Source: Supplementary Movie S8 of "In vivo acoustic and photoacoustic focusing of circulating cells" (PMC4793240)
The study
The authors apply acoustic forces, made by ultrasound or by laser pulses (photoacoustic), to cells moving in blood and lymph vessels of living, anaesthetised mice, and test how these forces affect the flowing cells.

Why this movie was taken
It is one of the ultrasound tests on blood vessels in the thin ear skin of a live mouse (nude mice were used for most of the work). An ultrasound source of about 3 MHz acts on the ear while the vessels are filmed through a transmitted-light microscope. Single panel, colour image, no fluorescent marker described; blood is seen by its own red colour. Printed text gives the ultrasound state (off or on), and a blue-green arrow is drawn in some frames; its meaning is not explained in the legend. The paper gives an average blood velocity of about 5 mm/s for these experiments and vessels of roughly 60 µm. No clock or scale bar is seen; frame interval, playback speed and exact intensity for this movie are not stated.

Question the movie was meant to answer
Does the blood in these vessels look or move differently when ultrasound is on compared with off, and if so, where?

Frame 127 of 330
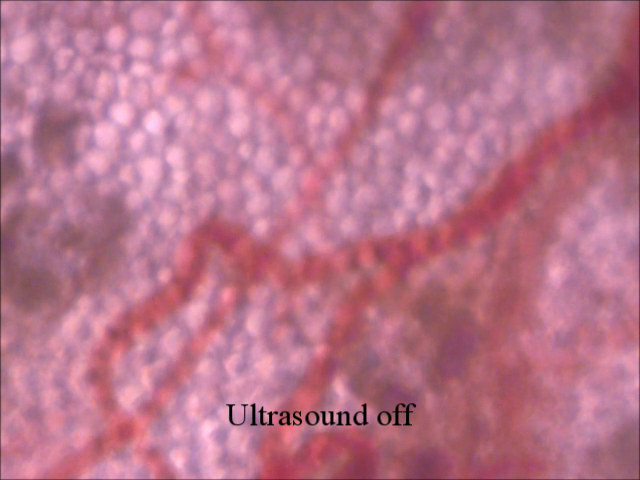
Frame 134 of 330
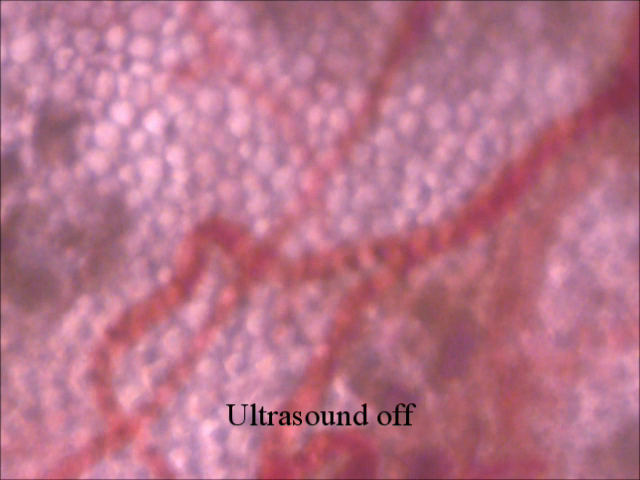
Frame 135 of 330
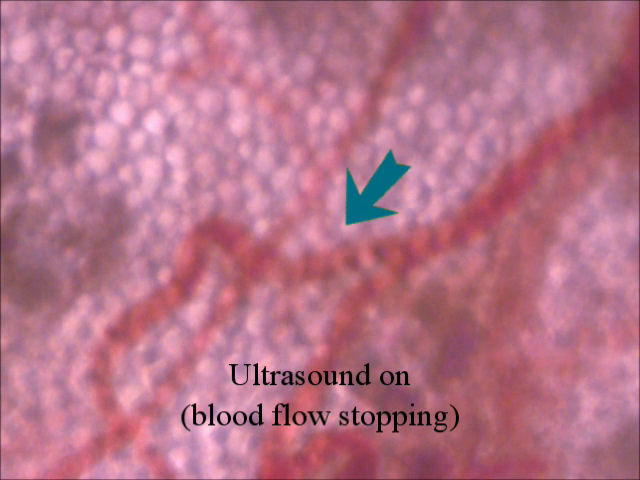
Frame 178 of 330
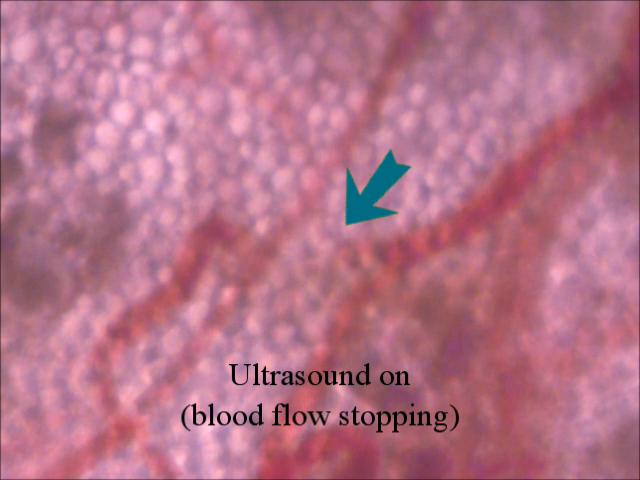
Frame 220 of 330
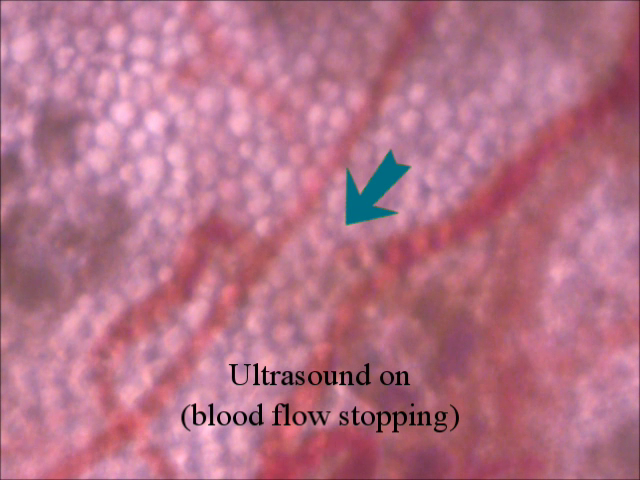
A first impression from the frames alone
The connection clears from its upstream end while its main feeder stalls, so its blood may have been squeezed out rather than washed out. Frames: the column fades next to the junction first (clearly by 142, nearly gone by about 160), slims as it pales, and survives longest at the trunk end. The wider limb, its largest feeder, drifts backward from about 143, and the straight limb halts near 155. Known: in a filled vessel, blood that leaves must be replaced by other fluid or the lumen must shrink. Inference: with both feeders failing, partial collapse of the lumen is attractive. However, the straight limb was delivering dilute blood just before, so plasma replacement is not excluded. This order of events helps separate compression or constriction from simple acoustic exclusion of red cells.

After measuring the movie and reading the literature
Vessel pales before its feeding vessels stall
In the one film and one vessel available, the vessel's middle loses most of its red colour at ultrasound switch-on before it looks narrower and before its feeding vessels stop, but the film cannot tell whether it was flattened, emptied only of red cells, or filled with diluted blood.

Tests that failed or could not be run come first. Deciding between squeezing and replacement needs the volume entering and leaving the vessel, or a marker for wall or plasma. Flow inside the connection could not be measured reliably, and nothing is labelled. A test for a moving pale front was too weak: it finds the late front visible in the straight vessel, but over the short connection its uncertainty includes both no front and that same front. Evidence for tissue closing on the lumen was not specific: tissue beside the straight vessel, which kept its blood, converged in 31 of 31 ultrasound windows, compared with 22 of 31 beside the emptied vessel.

What is seen, in 1 vessel at 1 switch-on: the connection loses its colour at ultrasound onset, far beyond earlier variation. The trunk end survives longest, mainly along its upper side. These parts of the first reading hold.

Three parts do not. The middle fades first, not the junction, although overlapping vessels blur the junction. The vessel pales before it narrows: signal falls to about 35-40% while width stays about 95% of baseline, which speaks against ring-like constriction. And the feeders halt after most of the clearing: the middle is at 40% by frame 140 with the loop still moving forward, and at 23% by 144 when the loop stops; the straight limb stops only near 156. Thus failing feeders did not start the emptying. That they failed because of the block is an inference.

What remains untested is mechanism. Exclusion of red cells from an open, plasma-filled lumen (35%), dilution by pale inflow (28%) and flattening seen from above (27%) all predict paling at constant width. Dilution is a real rival because the straight limb carried pale blood and kept moving until about 152, while the upper straight vessel slowed at 144, so some probably entered the connection. The first reader named this as a refuting condition; it is partly met for the late phase. A possible edit at frames 133-134 also coincides with onset.

The paper reports stopped flow and attributes it to acoustic forces; its figure draws full-width walls with no stated measurement. Its ear set-up figures and focusing figure add no data on this vessel. The nearest outside paper opened, PMC9800738, describes vessel deformation and flow reversal under stronger ultrasound with microbubbles. What is left as new is the order of events in this one vessel. None of 3 other movies could test it.

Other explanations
1. Flattening or partial compression squeezing blood out (27%). Against, first: tissue beside the straight vessel, which kept its blood, converges as much and more consistently (31 of 31 ultrasound windows above the highest earlier value, mean 1.07 px) than beside the emptied connection (22 of 31, mean 1.04 +/- 0.31; earlier 0.11 +/- 0.24, maximum 0.85; 0.11 at frame 140). Far lines: 6 of 31 and 0 of 31. So strain is regional, not specific. For: constant width is also what flattening along the viewing axis would give; loop blood drifts backward afterwards.
2. Dilution or wash-out by inflow (28%). For: the straight limb was pale and still moving at 4-6.5 px/frame to 152 while the upper straight vessel slowed to about 1 at 144; gradual dilution would also pale at constant width. The front test does not exclude it: mid-connection slope 0.055 frames/px [-0.025, 0.132] includes both zero and the 0.035-0.043 of a visible late front in the straight vessel. Against: middle clears before junction, trunk end is not swept.
3. Concentric constriction (5%). Against: signal fell to about 35-40% at 95% width.
4. Edit at 133-134 or another artefact shaping the apparent onset (5%). Haemoglobin bias in tissue tracking is small: 0.05 and 0.17 px when the straight vessel itself paled late; the connection gave -0.41 px in that comparison, its noise level.

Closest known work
PMC4793240 (source, opened): same event, read as acoustic flow stopping. New here: clearing order, constant width while paling, feeder halt after clearing, regional strain.
PMC9800738 (opened, passages; nearest outside paper): intravital ultrasound with microbubbles at 1-3 MPa in tumour vessels shows deformation, constriction, flow reversal, and shutdown from focal disruption plus network flow changes. Differs: microbubbles, higher pressure, tumour skinfold.
PMC6610233 (opened, passages): compression makes vessel blood signal vanish; in a small phantom tube apparent size stayed similar until it vanished, though that was near its resolution limit. Differs: external load, photoacoustics.
PMC10945333 (abstract only): microbubbles in chick membrane.

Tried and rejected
Velocity inside the connection gave no reliable value, so the volume balance that would decide squeeze against replacement cannot be closed. Wall and plasma are unlabelled, so that test cannot be run. My earlier claim that absence of a front argues strongly against wash-out was withdrawn after the positive control showed the test is too weak over this short segment. Tissue convergence first looked like collapse but the blood-filled vessel shows it too. First registrations failed. S7 flow field is a near-uniform shrink across a jump; S10 kymograph path missed the vessel centre; both unused.

